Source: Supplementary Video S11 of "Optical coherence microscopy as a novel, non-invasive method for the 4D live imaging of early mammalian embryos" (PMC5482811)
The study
The authors build an optical coherence microscope (OCM), which forms 3D images from back-scattered infrared light without labels, and use it to image living mouse and pig oocytes and embryos.

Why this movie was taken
It shows the output of automatic segmentation and tracking of the pronuclei in one living, unlabelled mouse zygote (F1 C57BL/6 x CBA), apparently untreated; a separate movie shows a nocodazole-treated zygote. It is a 3D rendering in one panel. Walls labelled XZ (red frame), YZ (yellow) and XY (green) carry grey OCM sections, in which cytoplasm is bright and nuclei are dark. The translucent yellow-brown surface is presumably the segmented cell body. Pink and blue objects are presumably the two tracked pronuclei, and the lines their trajectories; which colour is male or female is not stated. 3D datasets were taken 30 s apart, for about 2 to 2.5 h. No clock or scale bar is shown.

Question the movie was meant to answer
How do the size and position of each pronucleus behave over time, relative to each other and to the cell?

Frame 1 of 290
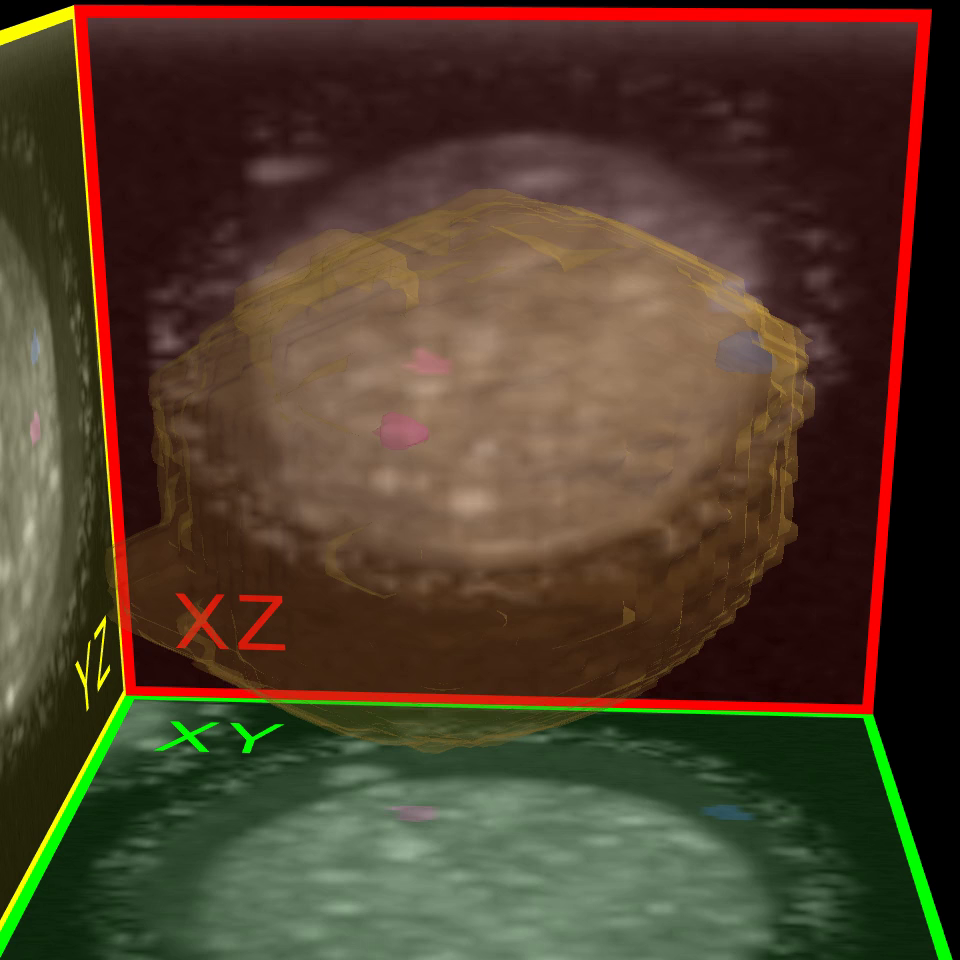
The cell is a mouse zygote with its two parental genomes still packed in separate nuclei. After fertilisation, the maternal chromosomes left beside the second polar body and the decondensing sperm chromatin each gain a nuclear envelope. Known work shows that these pronuclei swell by importing protein, replicate their DNA and move inward, ready for the first mitosis. In mouse, the male pronucleus forms in a surface bump, the fertilisation cone, whose flattening and local actin assembly launch it inward. The female forms deeper, held off the surface by a spindle remnant, and microtubules with dynein then move both slowly (PMC7864974). The movie asks how growth and migration proceed in each. Contrast is unlabelled: organelle-rich cytoplasm scatters strongly, nuclei weakly.

Both tracked pronuclei are tiny relative to the cell and far apart. This rendering alone cannot assign parentage, but a companion recording of the same zygote labels the one against the cortex male and the inner one female. In its bright-field view a clear bump, probably the fertilisation cone, protrudes beside the male, and a polar body sits on the female's side. A scale bar there makes the cell about 89 µm wide. A dark perivitelline gap and speckled shell, probably the zona pellucida, surround the cytoplasm. The large bulge on the segmented surface remains unidentified.

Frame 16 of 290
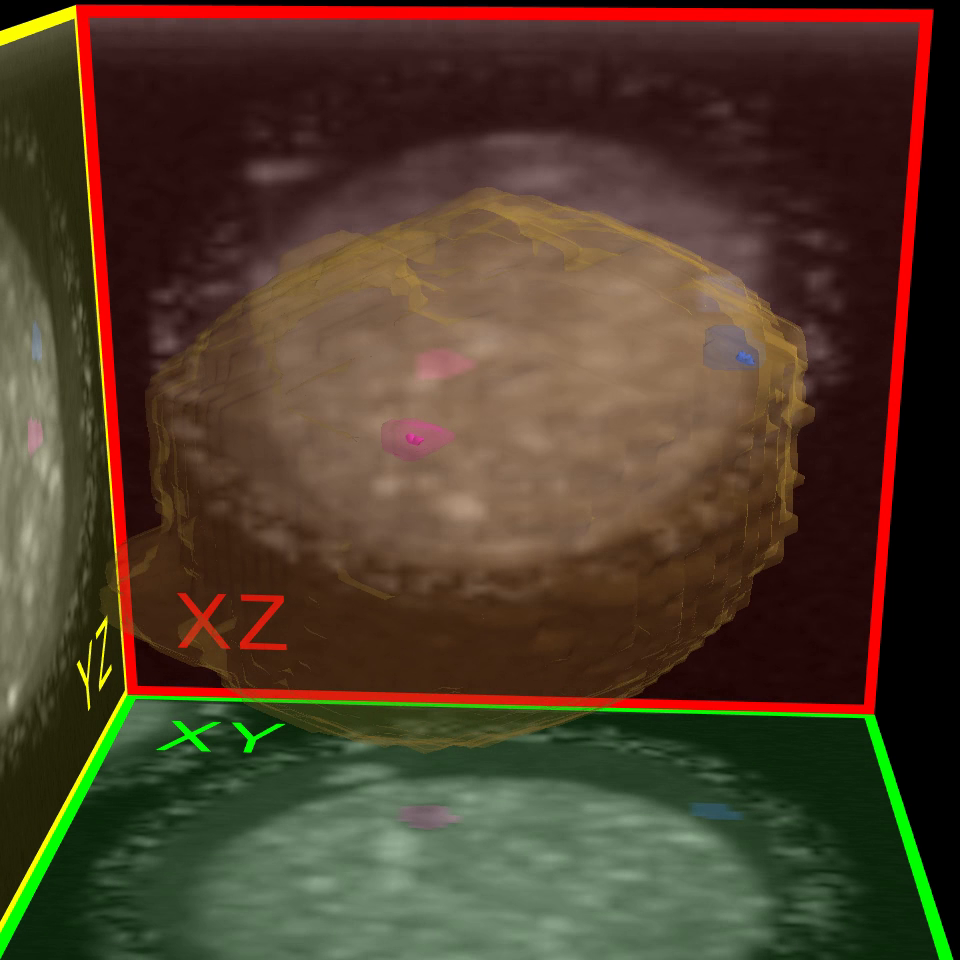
Both pronuclei are at the start of their growth and inward migration, and so far they have barely left their starting places. Over roughly 7 min (one 30 s dataset per frame), the inner, female pronucleus has become visibly longer in the 3D view and in the XY projection. This is probably early swelling, as import through nuclear pores brings in protein and water follows, together with fuller detection. In averaged sections of the same zygote in the companion recording, it is the inner end of a dark, poorly scattering strand that runs to the cell surface on the polar-body side, probably the spindle remnant left by the second meiotic division. Such a neighbour makes the edge of so small a nucleus hard to define.

The male pronucleus beside the cortex shows no clear growth. Its outline shifts slightly, but the companion bright-field view shows the fertilisation cone still protruding here, so this is not evidence of detachment. The new trajectories are small tangles in which jitter still rivals net travel. That fits slow, undirected or just-beginning transport; these frames cannot separate actin-driven from microtubule-driven motion.

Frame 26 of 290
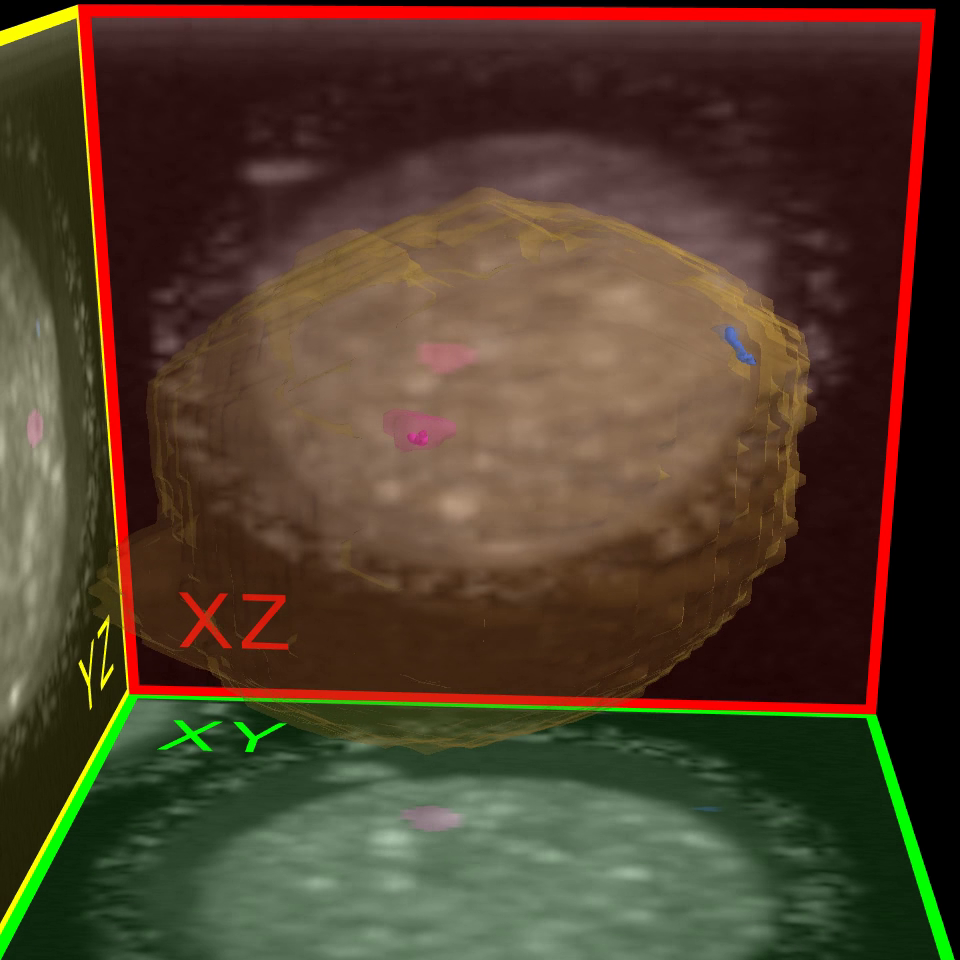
The male pronucleus beside the cortex is probably still there and still pressed against the cell edge, even though its tracked volume collapses to a sliver within a minute or two and stays that way. A nucleus that is importing protein would not lose most of its volume so fast, and the other pronucleus stays about the same size. As the volume vanishes, the segmented cell surface folds inward at that spot. The companion bright-field view of this zygote still shows the clear fertilisation cone protruding here, unchanged. Most likely the cone is so poor in organelles, and the layer of scattering cytoplasm around the nucleus so thin, that the software assigns part of this weakly scattering region to the outside.

The abrupt lengthening of its trajectory is therefore probably a shift in the centre of the remaining fragment, not a burst of transport. The inner pronucleus drifts only slightly over these roughly 5 min and its path remains a tangle, so directed inward migration is not yet evident in either.

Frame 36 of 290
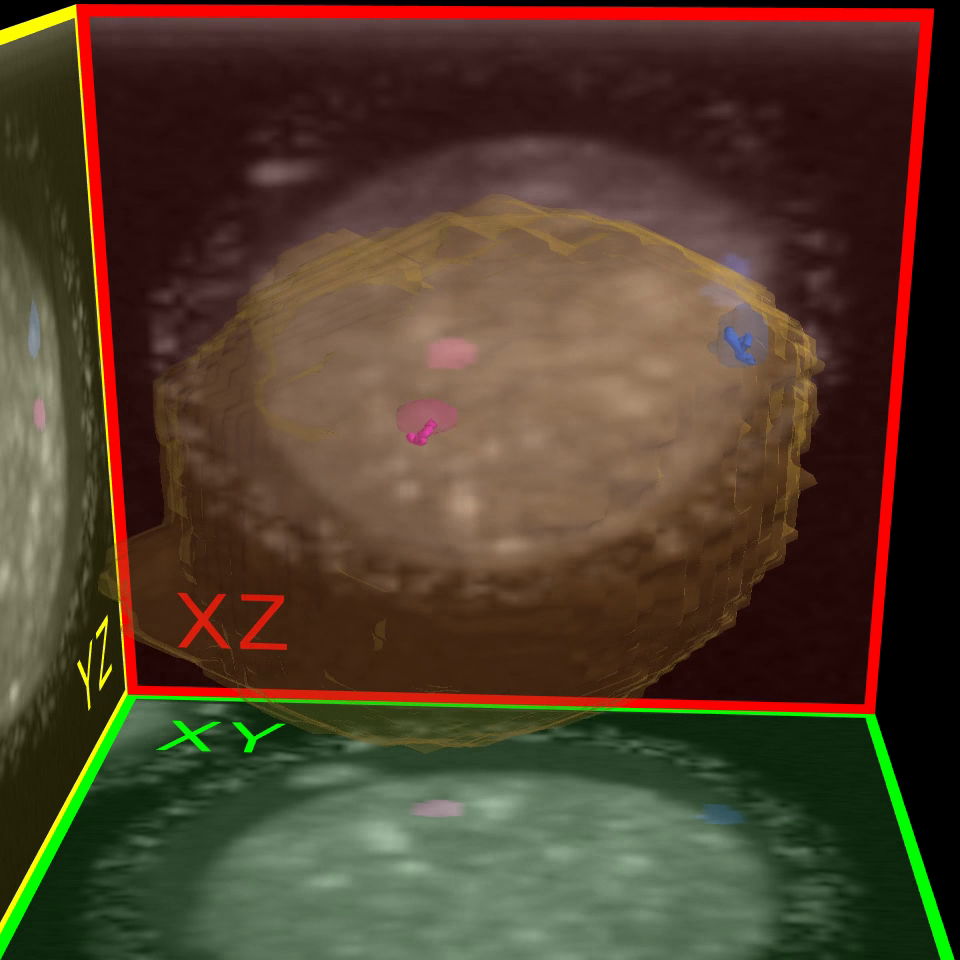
The male pronucleus beside the cortex was there all along: its tracked volume returns within about a minute and then holds, as the segmented cell surface moves back outward over it. This supports the reading that the earlier collapse was a segmentation failure at the thin cortical layer. The nucleus is still close to the cell edge, and its path has doubled back into a fork, with no clear inward travel. Its larger outline cannot be taken as growth, since most of the gain is recovered volume.

The inner pronucleus briefly drops to a sliver and recovers over the next few minutes, far too fast for a nucleus to lose and regain its contents, so this is detection noise too. It ends up rounder but no longer than before. The rounding is probably real: averaged sections in the companion recording now show a compact nucleus about 8–9 µm across, standing apart from the thinning dark strand on the polar-body side, as if it is separating from the spindle remnant. Its path has lengthened slightly, but nearby granules shift the same way and the bright-field cytoplasm starts to rearrange abruptly at the end of the interval, so some of this is probably movement of the whole cell or cytoplasm.

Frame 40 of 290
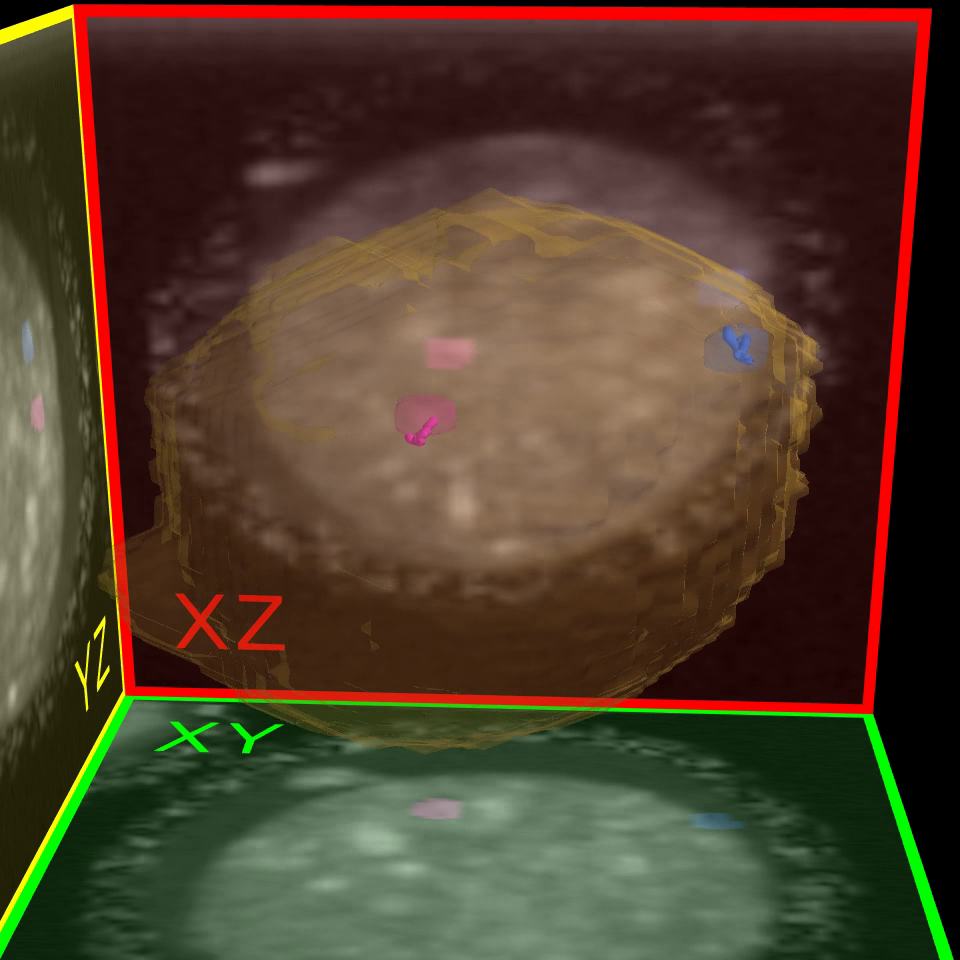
The male pronucleus is caught up in a change of the cell surface itself: in the companion bright-field view of this zygote, the fertilisation cone flattens markedly during these roughly 2 min, while the cytoplasm rearranges abruptly. In other mouse zygotes the flattening cone carries the male pronucleus inward while it stays in contact with the surface (PMC7864974). Here the tracked body becomes more compact as a thin spur along the cell edge, seen as a separate patch in XZ and a spike in YZ, shrinks away. That spur was probably cone or perivitelline space counted as nucleus, so my previous note's "recovered volume" likely included some non-nuclear space.

The body now lies slightly deeper in the cytoplasm in XY. This could be a first small inward step with the flattening cone, but trimming the outer spur would shift the measured position the same way, and the whole cell also shifts by about a micrometre. The inner pronucleus looks a little taller and stays in place, its path barely longer. Two minutes is too short to call this swelling, since nuclear import enlarges pronuclei over hours.

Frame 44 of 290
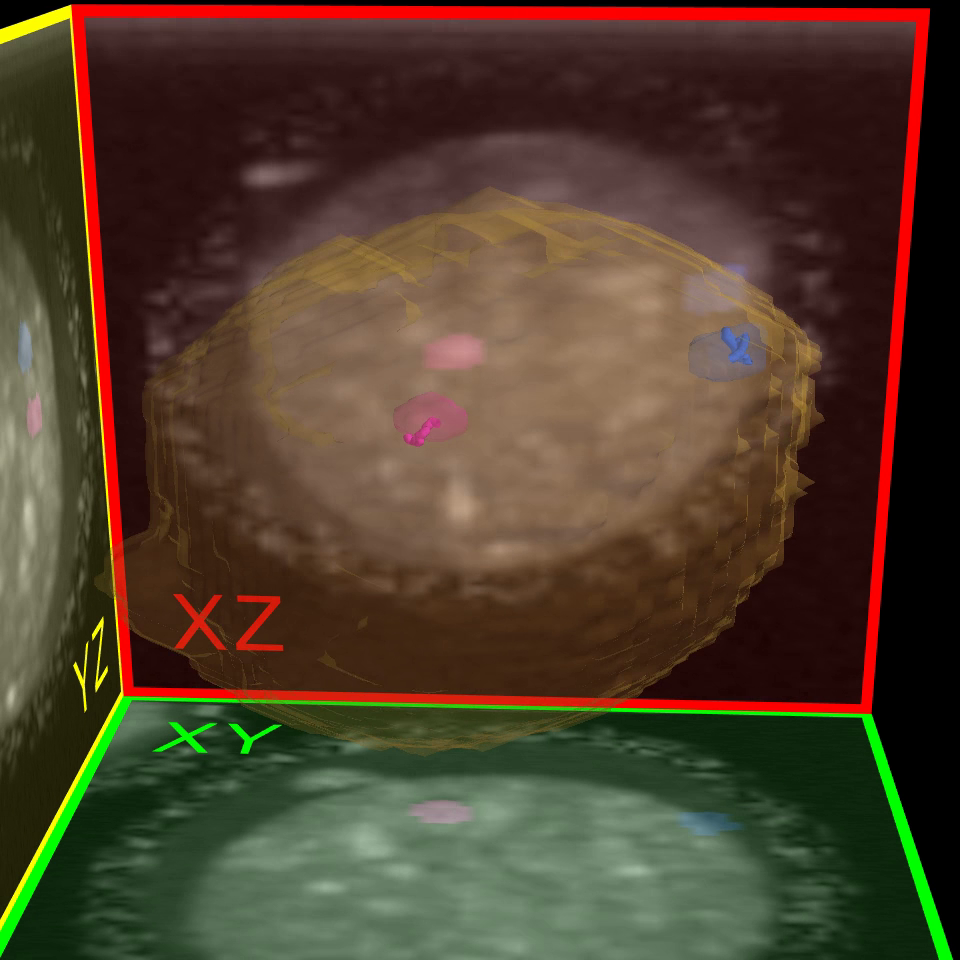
Both pronuclei are now detected as wider bodies, and each gains its extra width mainly on the side facing the other. The fertilisation cone, in the companion bright-field view of this zygote, is now only a slight bump, and the matching OCM section shows the male pronucleus as a clear dark body about 10 µm across, enclosed by scattering cytoplasm for the first time. Better contrast with its surroundings therefore probably explains much of its wider outline. The flattened cone may also have carried it slightly inward, but it still reaches the cell edge and its path remains almost unchanged.

Real swelling by nuclear import probably contributes little: a gain of roughly a fifth in width in 2 min is too fast for pronuclei that enlarge over hours. The inner pronucleus first puts out a small bump toward its partner, which then fills out into a smoother outline; the edge advances by about one sampling step of the dataset, so this too is mostly fuller capture of a weakly scattering nucleus. Sustained size over later frames is the test. The gap between the outlines narrows without either nucleus clearly travelling.

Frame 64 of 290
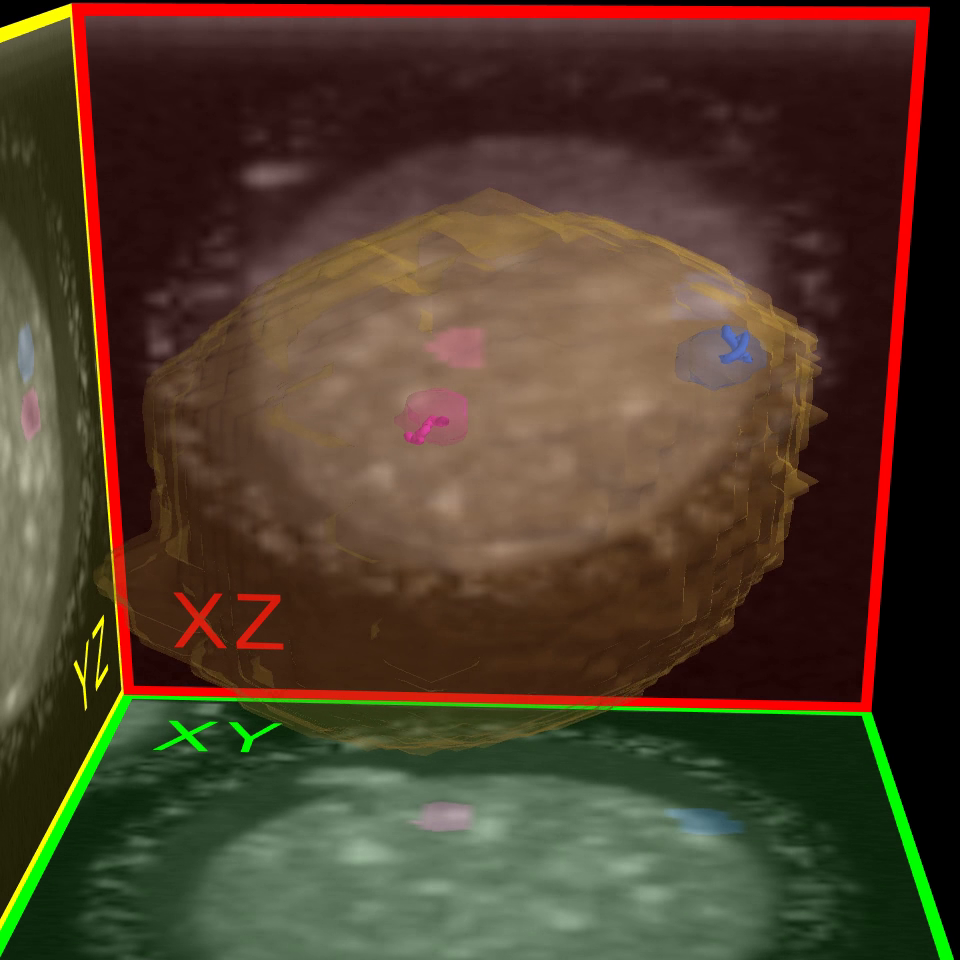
The male pronucleus beside the cortex keeps its larger size and adds to it over these 10 min, so the earlier widening was not just flicker. Its edge facing the cell interior extends gradually in the 3D view and its projections, while its outer edge stays by the cortex and its path barely lengthens. This fits slow swelling by nuclear import, with the nucleus expanding into the cytoplasm because the cortex limits it on the other side. More complete detection still probably explains part of the gain, and there is no sign yet of detachment.

The inner, female pronucleus starts to move. Its outline loses width on the side away from its partner, which alone could be trimming, but the dark nucleus itself, measured in the companion sections of the same zygote, shifts about 3 µm, mostly away from the nearby cell surface and toward the interior, at nearly constant diameter (about 9.5 µm). In this view that direction runs along the line of sight, so it shows only as the small inward shift in XY. Cytoplasmic granules rearrange far more over the same period, so this is not simple carriage by the cytoplasm.

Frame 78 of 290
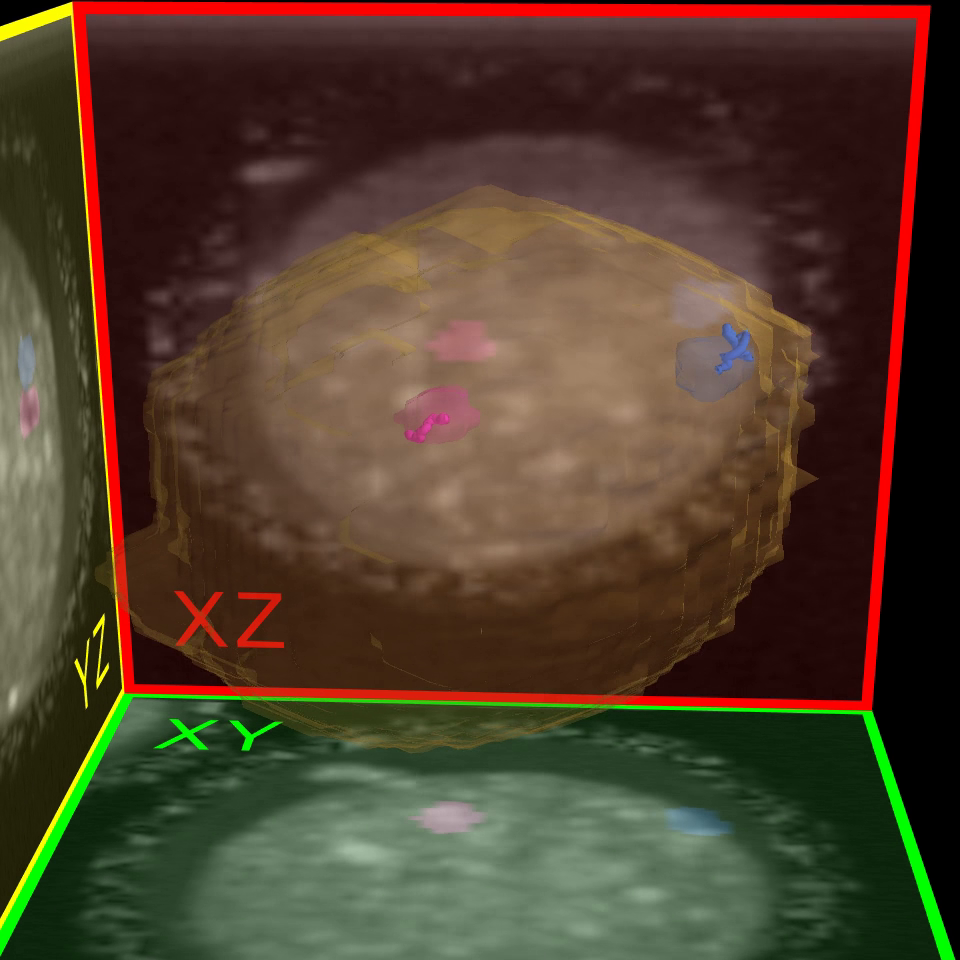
The pronucleus beside the cortex now gives the first reasonable sign of leaving the cell edge. Over these roughly 7 min its cortical side withdraws while its side toward the middle depth of the cell extends, so it becomes rounder rather than clearly larger. The shift builds gradually, appears in all three sections, and adds a new branch to the path pointing inward and deeper. Whole-cell drift is unlikely, since the inner pronucleus does not move with it. Part of the change could still be trimming at the thin cortical layer, because the edge facing its partner has not advanced. If it is real, actin pushing at the cortex or dynein pulling along microtubules could drive it; these frames cannot say which.

The inner pronucleus stays in place with almost no added path. Late in the interval its outline extends again toward its partner, regaining width. This came too quickly to be convincing swelling, so its earlier narrowing was probably detection variation too.

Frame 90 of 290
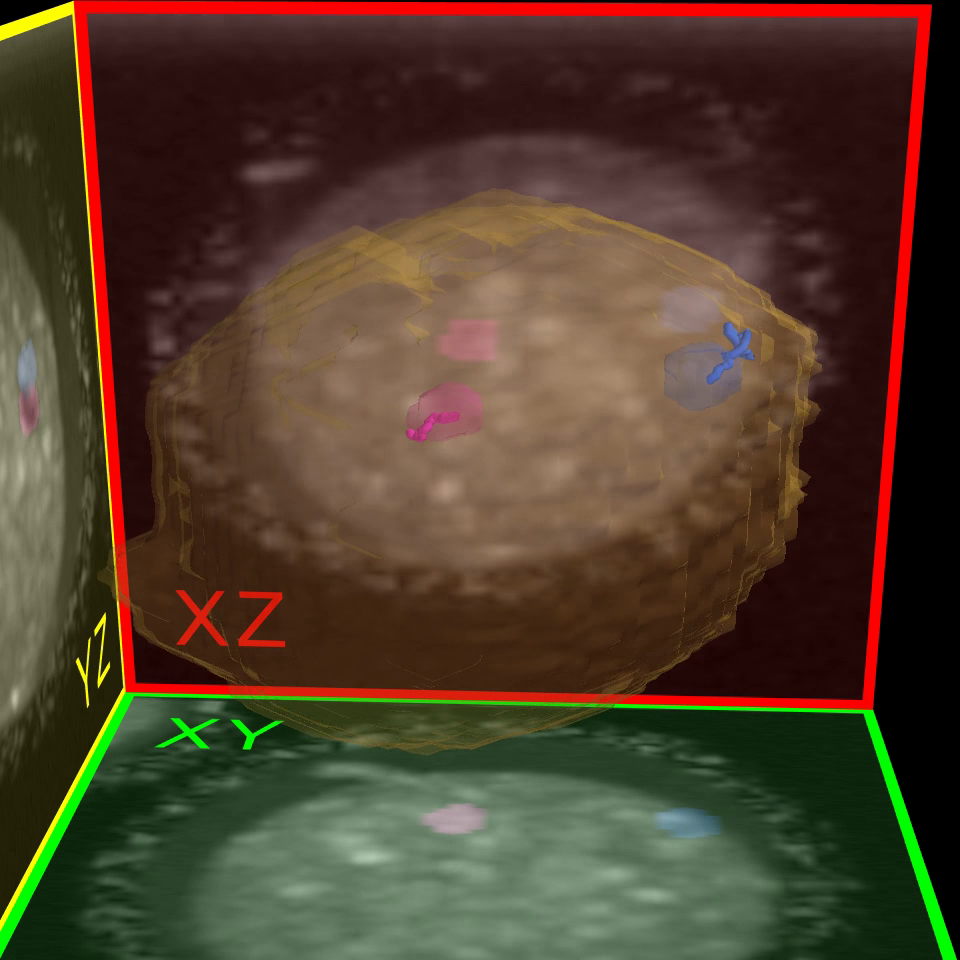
The male pronucleus is now probably moving inward as a whole, which strengthens the detachment reading. Over about 6 min its partner-facing edge advances first, with a brief uneven extension, and its cortical edge then follows. Its size stays nearly constant, so swelling or trimming of one side alone no longer explains the shift. The path extends steadily toward the partner and deeper into the cell. With the cell about 89 µm wide by the companion's scale bar, the rate is roughly half a micrometre per minute. In other mouse zygotes male pronuclei average about 0.4 µm/min in their first half hour, driven by the flattening fertilisation cone and local actin, faster than the later dynein-dependent phase (PMC7864974). The companion bright-field view still shows a remnant of the cone here, so an actin-based push is the likelier driver, though dynein cannot be excluded.

The inner pronucleus becomes more compact and its path grows slightly. In the companion sections the nucleus itself moves just under 2 µm, partly toward its partner and partly away from the surface, so its travel is real. The two centres come closer from opposite sides, which whole-cell drift cannot produce, but a clear gap remains.

